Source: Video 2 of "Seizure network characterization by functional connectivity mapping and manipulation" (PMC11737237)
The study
The authors use widefield calcium imaging in mice to map how electrical stimulation and seizures involve a bilateral cortical network of primary somatosensory cortex (S1) and secondary motor cortex (M2), and test what destroying one node does.

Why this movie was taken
It is the post-ablation half of a before/after pair from one mouse (Video 1 is pre-ablation; the assignment rests on file order, as both may carry the same printed title). Right M2 was lesioned with current (1.0 mA, 10 s); three days later right S1 was stimulated (0.5 mA, 50 Hz, 1 s). The awake, head-fixed Thy1-GCaMP6f mouse is viewed through a window about 8 mm wide over the dorsal cortex. Single panel, average of trials, spatially smoothed. Colour should be dF/F of GCaMP, corrected for blood signals (blue low, yellow high; bar to 0.12). No clock, scale bar or orientation label; stimulus time is not marked. Imaging ran at 120 Hz with 470 and 530 nm light; the movie's frame interval is not stated.

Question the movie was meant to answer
After M2 ablation, where and when does cortical calcium change when S1 is stimulated?

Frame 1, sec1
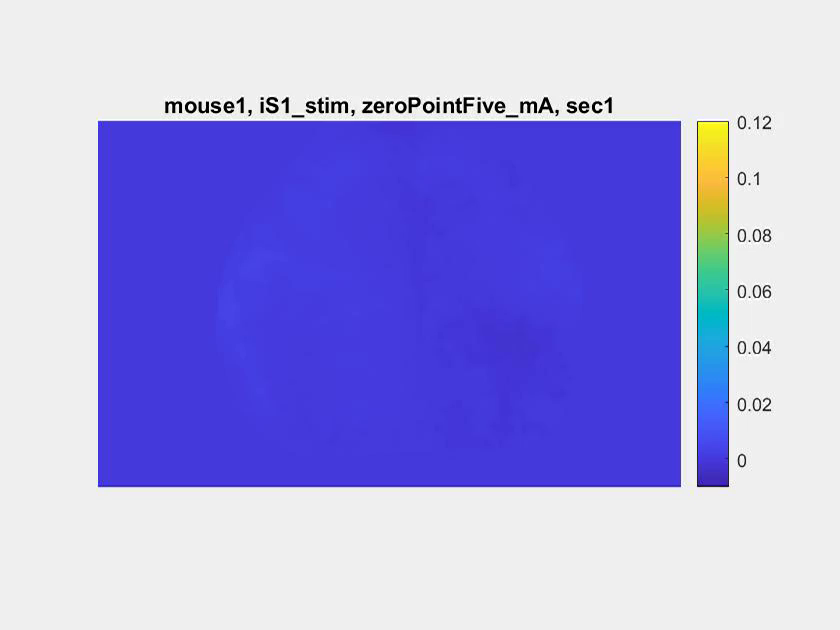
The dorsal cortex of an awake mouse lies under this window, both hemispheres side by side with a faint midline between them. In Thy1-GCaMP6f mice the indicator sits mainly in excitatory pyramidal neurons. Spiking opens their voltage-gated calcium channels, and calcium binding brightens GCaMP, so each point reports the summed activity of many cell bodies, dendrites and axons, more slowly than the spikes themselves. S1 and M2 pyramidal cells excite each other within a hemisphere, and callosal axons link them to their counterparts across the midline, while local interneurons normally limit the spread.

The coming 50 Hz train should drive axons and cells near the right S1 electrode directly, then recruit partners through synapses. With right M2 lesioned three days earlier, the test is which routes still carry activity: the remaining local circuit, the direct callosal path, or neither.

For now the cortex is at baseline. dF/F is near zero in both hemispheres, with no focus that would indicate an evoked response. One hemisphere holds a patch slightly below zero, too weak to interpret as inhibition; residual blood signal or the electrode or injured tissue could explain it. Without an orientation label, I cannot assign it to S1 or to the lesion.

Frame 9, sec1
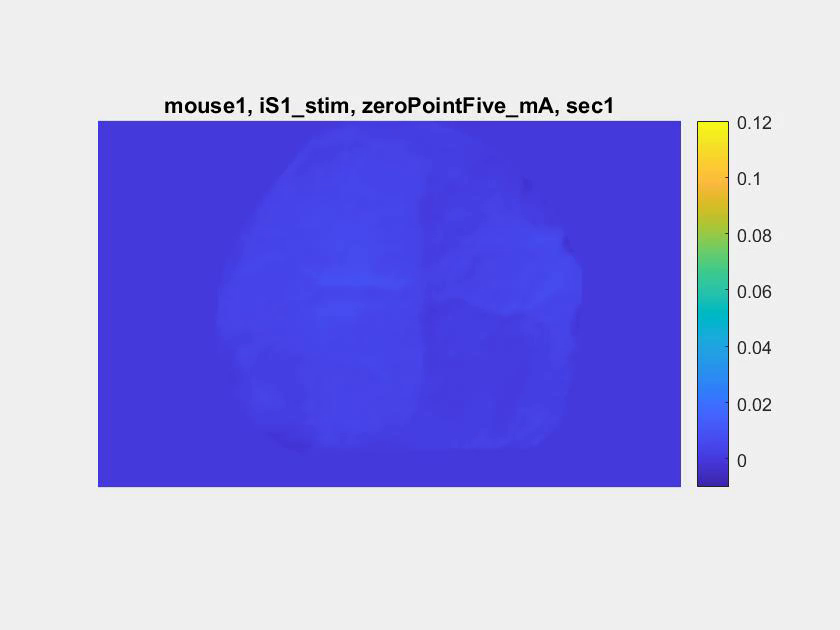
The cortical signal rises slightly over broad territories, but no seizure-like or clearly evoked response has begun. GCaMP dF/F climbs to about 0.004–0.006 over much of one hemisphere and to about 0.003 in a lateral sector of the other, while the rest of that second hemisphere stays near zero. Strong drive from an S1 electrode should produce a local focus first, and none stands out.

The rise carries thin lines. The strongest runs outward from near the midline across the middle of the stronger hemisphere, and its sharp edge fits no cortical area. The lines strengthen in step with the broad signal, so a slight brain shift or incompletely corrected blood signal could produce much of both. A bout of movement or arousal could also drive pyramidal cells broadly while shifting the brain, so a real calcium rise is possible but not shown.

The earlier below-zero patch has largely faded, so it was a passing fluctuation, not a fixed mark of the lesion. The asymmetry cannot yet be attributed to M2 loss.

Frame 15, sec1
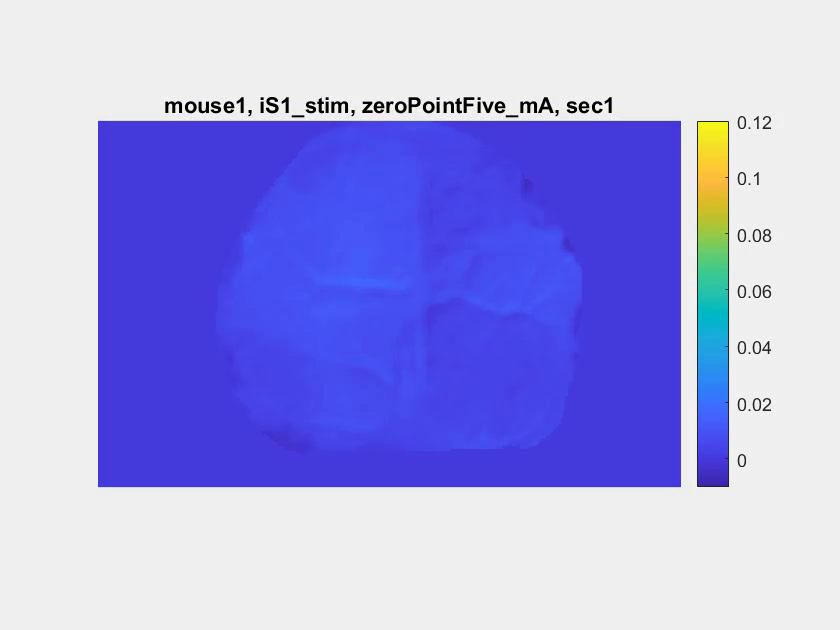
The cortical signal keeps rising with no evoked focus, and a brain shift or blood signal is at least as likely a source as pyramidal-cell calcium. GCaMP dF/F reaches about 0.007–0.011 over most of one hemisphere, strongest in its anterior and medial cortex, and averages about half as much in the other, mainly in its lateral sector. No front travels out from an S1-like site, so synaptic spread from a stimulus does not explain the rise.

More thin lines sharpen across both hemispheres and around the lateral sector, and small below-zero spots appear on the window edge. Some bright lines have a dark companion alongside, as expected when an edge or vessel moves slightly under the camera. The lines still strengthen together with the broad signal. A movement or arousal bout could add real activity, but these frames cannot separate it.

The hemispheric difference persists, but lesion-reduced activity, unequal optics and image shift all remain possible. Nothing here yet tests whether losing M2 blocks propagation.

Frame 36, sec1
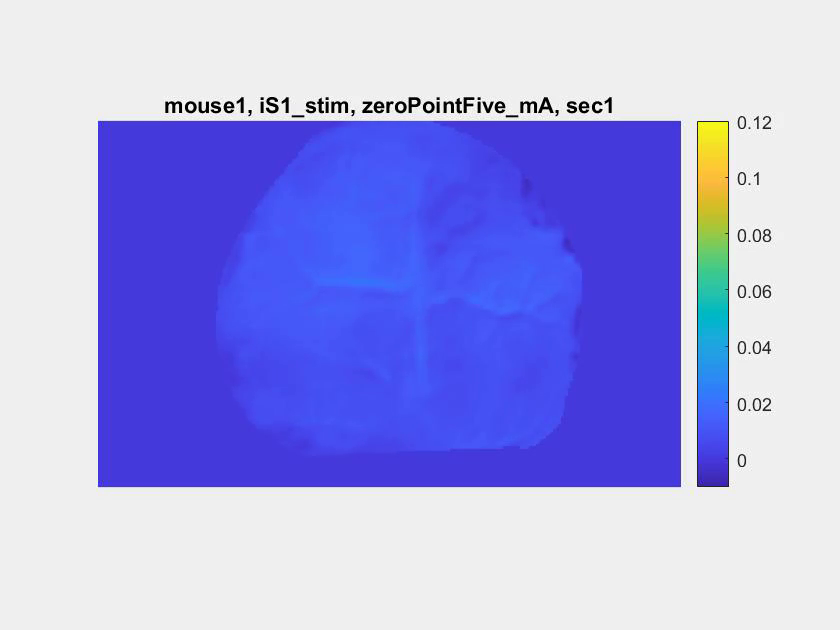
The cortical signal reaches its highest level so far in both hemispheres, still without an evoked response. GCaMP dF/F rises to about 0.015 in the strongest, mid-level part of one hemisphere and to about 0.012 in the lateral sector of the other. The probable posterior cortex of the weaker hemisphere joins in and now matches its counterpart. This catch-up is diffuse, with no front moving out from an S1-like focus.

The posterior gap between hemispheres closes over these frames, so that part was fluctuation rather than a fixed effect of M2 loss. The anterior gap does not close: probable anterior cortex of the weaker hemisphere stays about 0.003–0.004 lower. Injured M2 could contribute, but orientation is inferred only from the window's narrower end.

The midline brightens as a thin strip, and the cross-hemisphere lines reach full strength together with the broad signal. The sagittal sinus runs along the midline and contains no neurons, so residual blood signal or slight motion probably contributes, perhaps to most of the broad rise too.

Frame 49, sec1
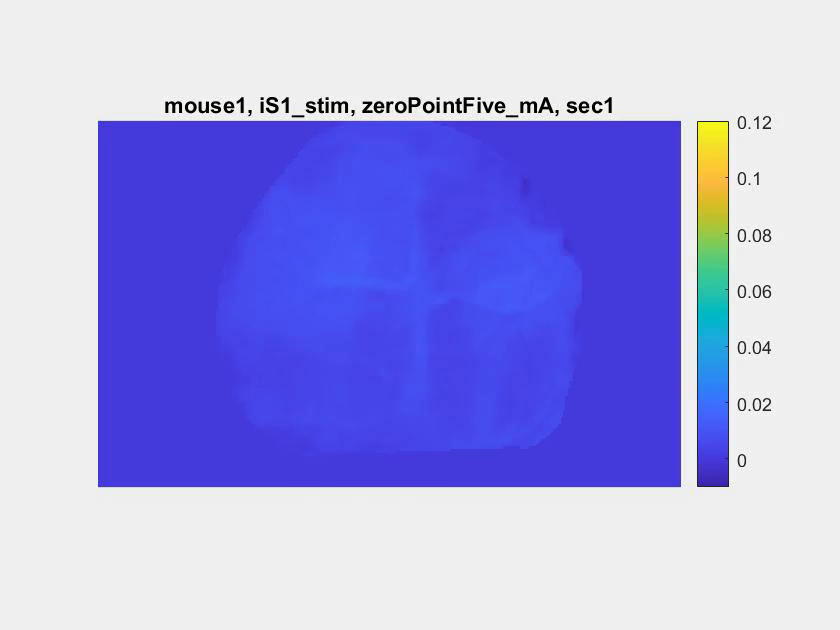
The cortical signal stops climbing and eases back, still without an evoked response. GCaMP dF/F slips gradually, from about 0.015 to 0.010 in the strongest mid-level cortex and to lower values elsewhere. The rise and its reversal make one slow, shallow wave, unlike the local, steep recruitment an S1 train should produce.

The fall is uneven. The probable posterior cortex sinks on both sides, while mid-level cortex of the stronger hemisphere and the lateral sector of the weaker one hold up best. This roughly bilateral pattern could reflect coupled sensorimotor areas, but it is too faint to assign to S1.

The thin lines and midline strip fade in proportion to the broad signal, as they rose with it. A shared source such as brain motion or residual blood signal therefore remains at least as likely as pyramidal-cell calcium, although a movement bout could produce both. The probable anterior cortex of the weaker hemisphere stays lowest, consistent with injured M2 but not proof of it.

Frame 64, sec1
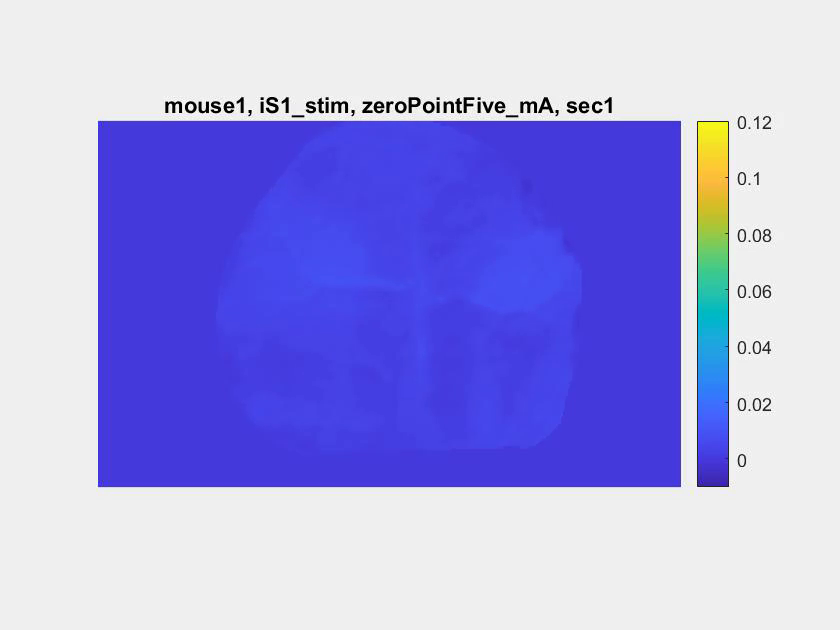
The cortical signal keeps settling, and what remains is concentrated in a mid-level patch in each hemisphere. GCaMP dF/F falls unevenly to about 0.002–0.004 over most cortex, while the two patches stay at about 0.007–0.009. They stand out because their surroundings fade, not because they rise, so this is not the start of an evoked response.

Their rough mirror placement suits paired somatosensory areas, which in other mouse imaging often fluctuate together through callosal links and shared thalamic input. That would mean some bilateral coupling survives M2 loss, but this is a guess: the thin lines are weaker but still present, and the patch in the formerly weaker hemisphere has a crisp edge along one of them, where a vessel or slight shift could shape the signal.

The probable anterior cortex of the stronger hemisphere has now dropped almost to its counterpart's level. This weakens the link between the low anterior signal and injured M2, since much of that gap was transient.

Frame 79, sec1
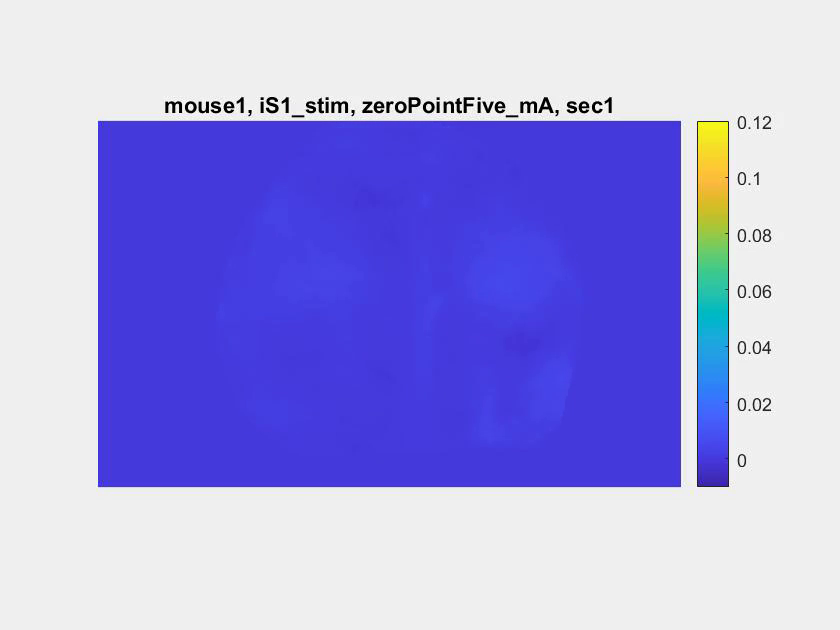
The cortical signal falls to about baseline, leaving two fading mid-level patches, one in each hemisphere, and still no evoked response. GCaMP dF/F declines in both patches to about 0.001–0.004 and to near zero across most cortex. The patches decay together but not equally: the formerly weaker hemisphere keeps the more distinct one. A small, regular ripple of under about 0.001 rides on the decline, possibly residual heartbeat.

The thin lines have nearly vanished, and the longer-lasting patch has lost its crisp edge and become a rounded, soft-bordered area. Vessel or motion edges therefore explain it less well than I suggested. Paired somatosensory territories sharing callosal or thalamic input remain the better guess, which would mean some bilateral coupling persists without right M2. Neither patch is identified as S1, however, and dF/F stays well below 0.01.

Just behind the stronger patch, probably, a small spot dips slightly below zero. Local inhibition could do this, but so could residual blood signal or an electrode, and it is too weak to choose.

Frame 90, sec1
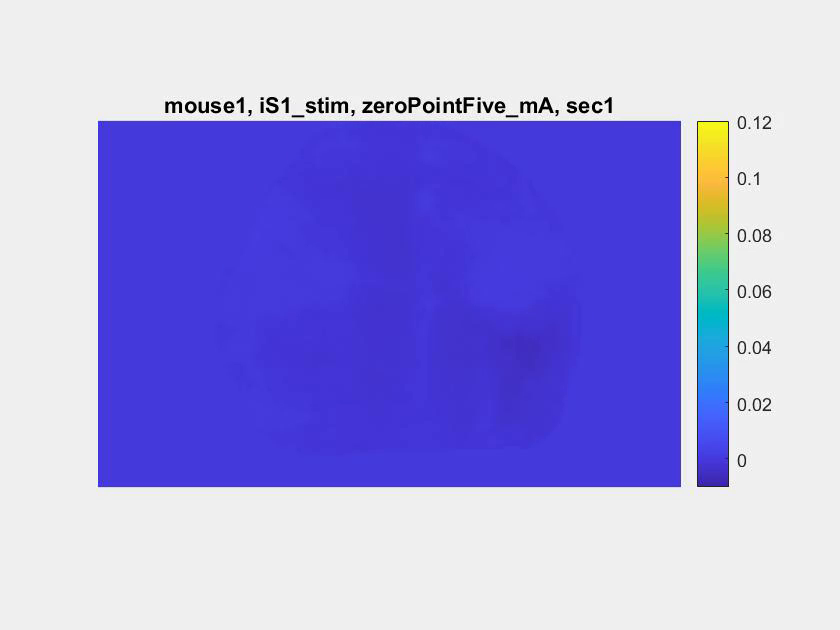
The cortical signal slips just below its reference level across much of both hemispheres, still without an evoked response. GCaMP dF/F falls in both mid-level patches. The patch in the formerly stronger hemisphere goes first, while its counterpart shrinks to a core and then flattens to about zero. This unequal decay weakens the case for tight callosal coupling, though the cause could be ordinary fluctuation as easily as M2 loss.

The small below-zero spot behind the longer-lasting patch spreads into a broad, probably posterior territory, and weaker dips appear in the opposite posterior and medial cortex. Negative dF/F means less calcium than the reference period, so withdrawn excitatory drive explains it without active inhibition. Its spread argues against a point-like electrode artefact, and the thin motion-like lines are now absent, but imperfect blood correction remains possible at only a few thousandths of dF/F.

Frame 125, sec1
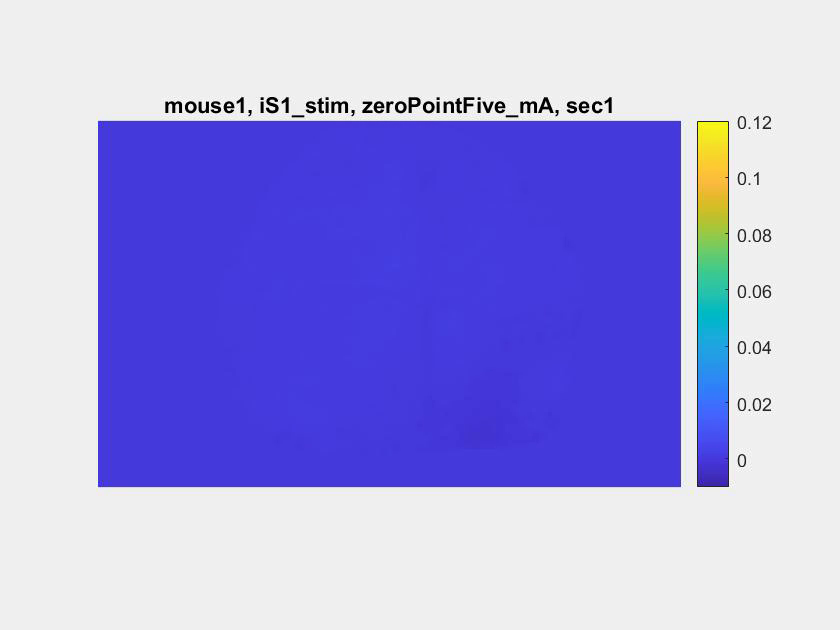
Pyramidal-cell activity probably passes through a brief trough and recovers to its reference level, still without an evoked response. The dip in the probable posterolateral cortex of the formerly weaker hemisphere first deepens and widens, briefly touching the lower display limit of -0.01 dF/F, while the patch ahead of it shrinks. The low area then draws back toward the lateral edge and fades. The rest of cortex, only slightly negative, also returns nearly to zero, leaving a faint low spot near the posterior margin.

Full reversal shows a passing fluctuation, so lasting silencing from M2 loss is not needed to explain it. Excitatory drive that withdrew and returned fits best, though a regional change in blood volume, incompletely corrected, could look the same. Zero itself depends on which stretch before the stimulus was used as reference, so the change here is firmer evidence than the sign.

Ongoing activity not locked to the stimulus should shrink in a trial average. Dips this size, and a regular ripple at a heart-like rhythm that does not cancel, suggest that few trials were averaged.

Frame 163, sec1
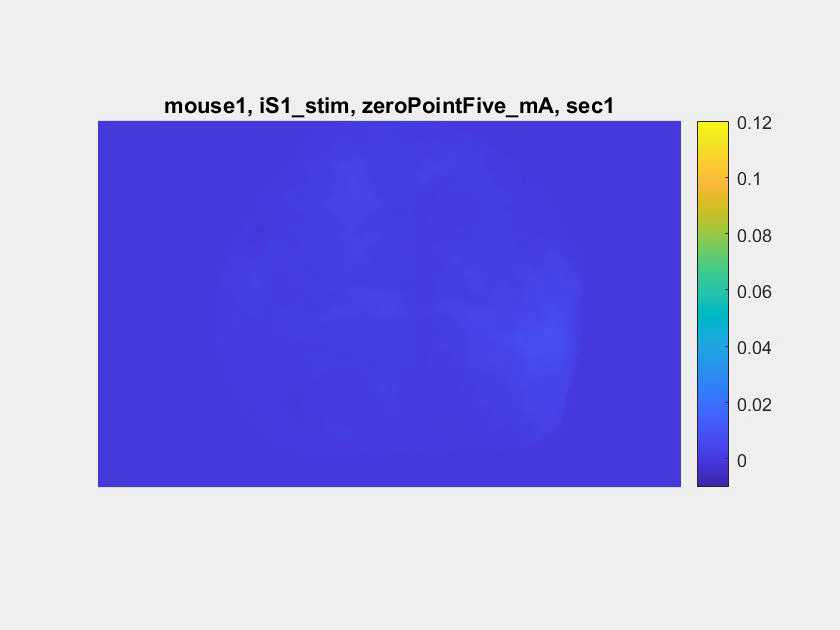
Pyramidal cells in the probable posterolateral cortex of the formerly weaker hemisphere become slightly more active, giving the clearest local focus so far. GCaMP dF/F rises there first, spreads toward the midline and forward, then concentrates near the lateral edge at only about 0.007. Still fainter patches, about 0.002, then appear in the opposite hemisphere, in probable anteromedial and mid-level medial cortex.

This lateral territory is the one that recently dipped, and it has climbed at a slow, nearly steady pace from the bottom of that dip. A continuing recovery of ongoing activity therefore fits better than early S1 drive, which should be larger and steeper. Part of the contrast between dip and focus also depends on where the reference level was set. The late, faint opposite patches could be relayed through long-range axons, but shared thalamic or arousal input could reach these areas at different times.

A shallow, probable anterior dip also came and went in this hemisphere. The effect of M2 loss remains untested.

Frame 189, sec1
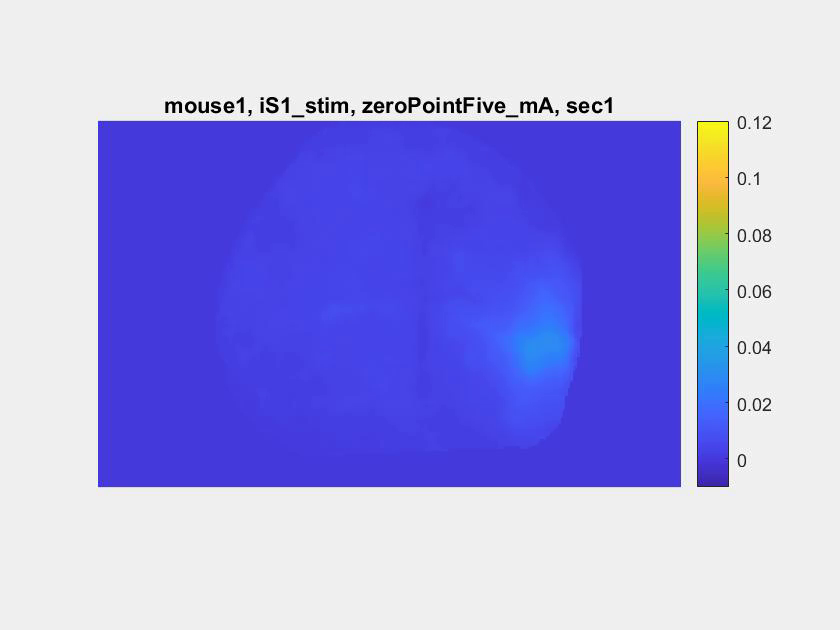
Pyramidal cells at the lateral focus are now strongly driven, probably by the start of the S1 train. For most of this interval GCaMP dF/F there only crept up to about 0.01, then jumped to about 0.03 in the last three frames, peaking at the core and grading outward. Direct excitation of axons and cells around an electrode, with local synaptic recruitment, would give this shape. This is the larger, steeper rise I was waiting for. The slow ramp before it continues a climb that began dozens of frames earlier, far longer than any latency to an electrical pulse, so it is probably ongoing activity or a processing effect. The same mouse's pre-ablation movie shows a similar weak rise at this site before its jump.

If this is S1, this hemisphere is the stimulated, lesioned right one. A patch of its anteromedial cortex, near where M2 should lie, stays near zero while nearby cortex rises slightly, as lost M2 cells would predict.

The opposite hemisphere rises faintly and broadly, with a slight mid-level medial band but no mirror-image lateral focus, so strong callosal recruitment is not evident yet.

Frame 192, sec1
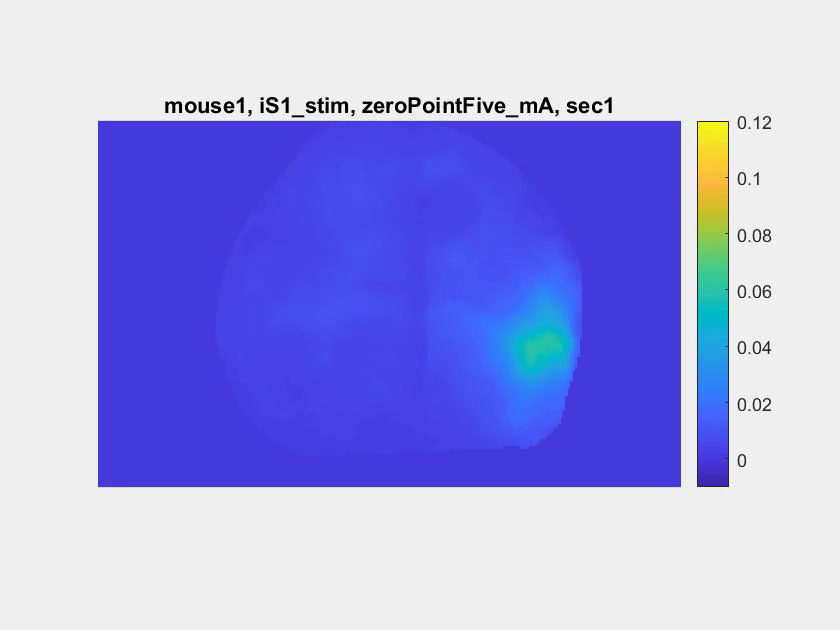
Pyramidal cells around the presumed right S1 electrode are driven harder with each frame, as expected during a 50 Hz train. GCaMP dF/F at the core climbs from about 0.03 to 0.06 without the peak moving, so ongoing fluctuation is now an unlikely cause. Pulses would arrive every 20 ms, faster than calcium and GCaMP decay, so their signals would summate. The halo brightens forward, backward and toward the midline almost in proportion to the core, and the area above half the peak stays near 1.9 mm². Neighbours are thus driven harder rather than newly recruited. Horizontal axons may carry this, but scattered light can also make a halo: fluorescence from deep cortex may cover 3–4 mm at the surface (PMC7647397).

A rounded patch of anteromedial cortex in this hemisphere stays near zero while tissue around it, including a strip ahead of it, rises slightly. This strengthens the case for the M2 lesion there, though weak input remains possible.

The opposite hemisphere gains only about 0.003, reaching under 0.01 in a mid-level band and anteromedial cortex. Callosal relay, perhaps into left M2, could explain this, but so could shared input. It still shows no mirror-image S1 focus.

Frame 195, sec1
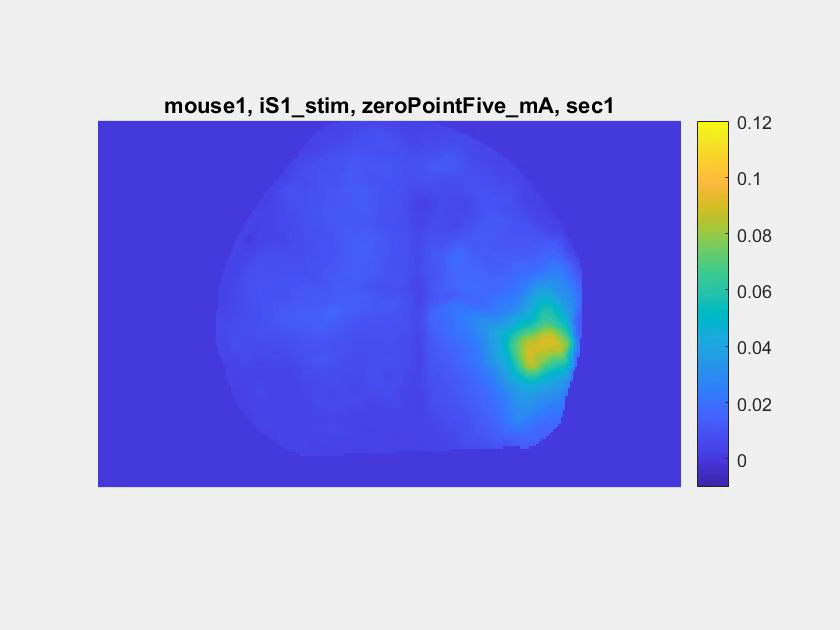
Pyramidal cells around the presumed right S1 electrode keep gaining calcium at a nearly even pace, with GCaMP dF/F at the core rising from about 0.06 to 0.09. The near-equal steps show no plateau yet, so influx still outpaces calcium clearance, and neither local inhibition nor fatigue has capped the response. The peak stays fixed while its flanks brighten forward, backward and toward the midline, which fits a driven site recruiting neighbours rather than a travelling seizure front.

A small medial patch ahead of the focus also strengthens, probably through S1 axons to sensorimotor cortex. The presumed M2 lesion remains the dimmest part of anteromedial cortex, but its margins fill in slightly, so surviving cells, axons or scattered light may contribute there, and "near zero" fits only its core.

The opposite hemisphere gains only a few thousandths, in anteromedial cortex and a mid-level patch. The midline, which lacks neurons, stays dark, favouring a neuronal source. Some drive may cross, but still weakly and without a strong mirror-image S1 focus.

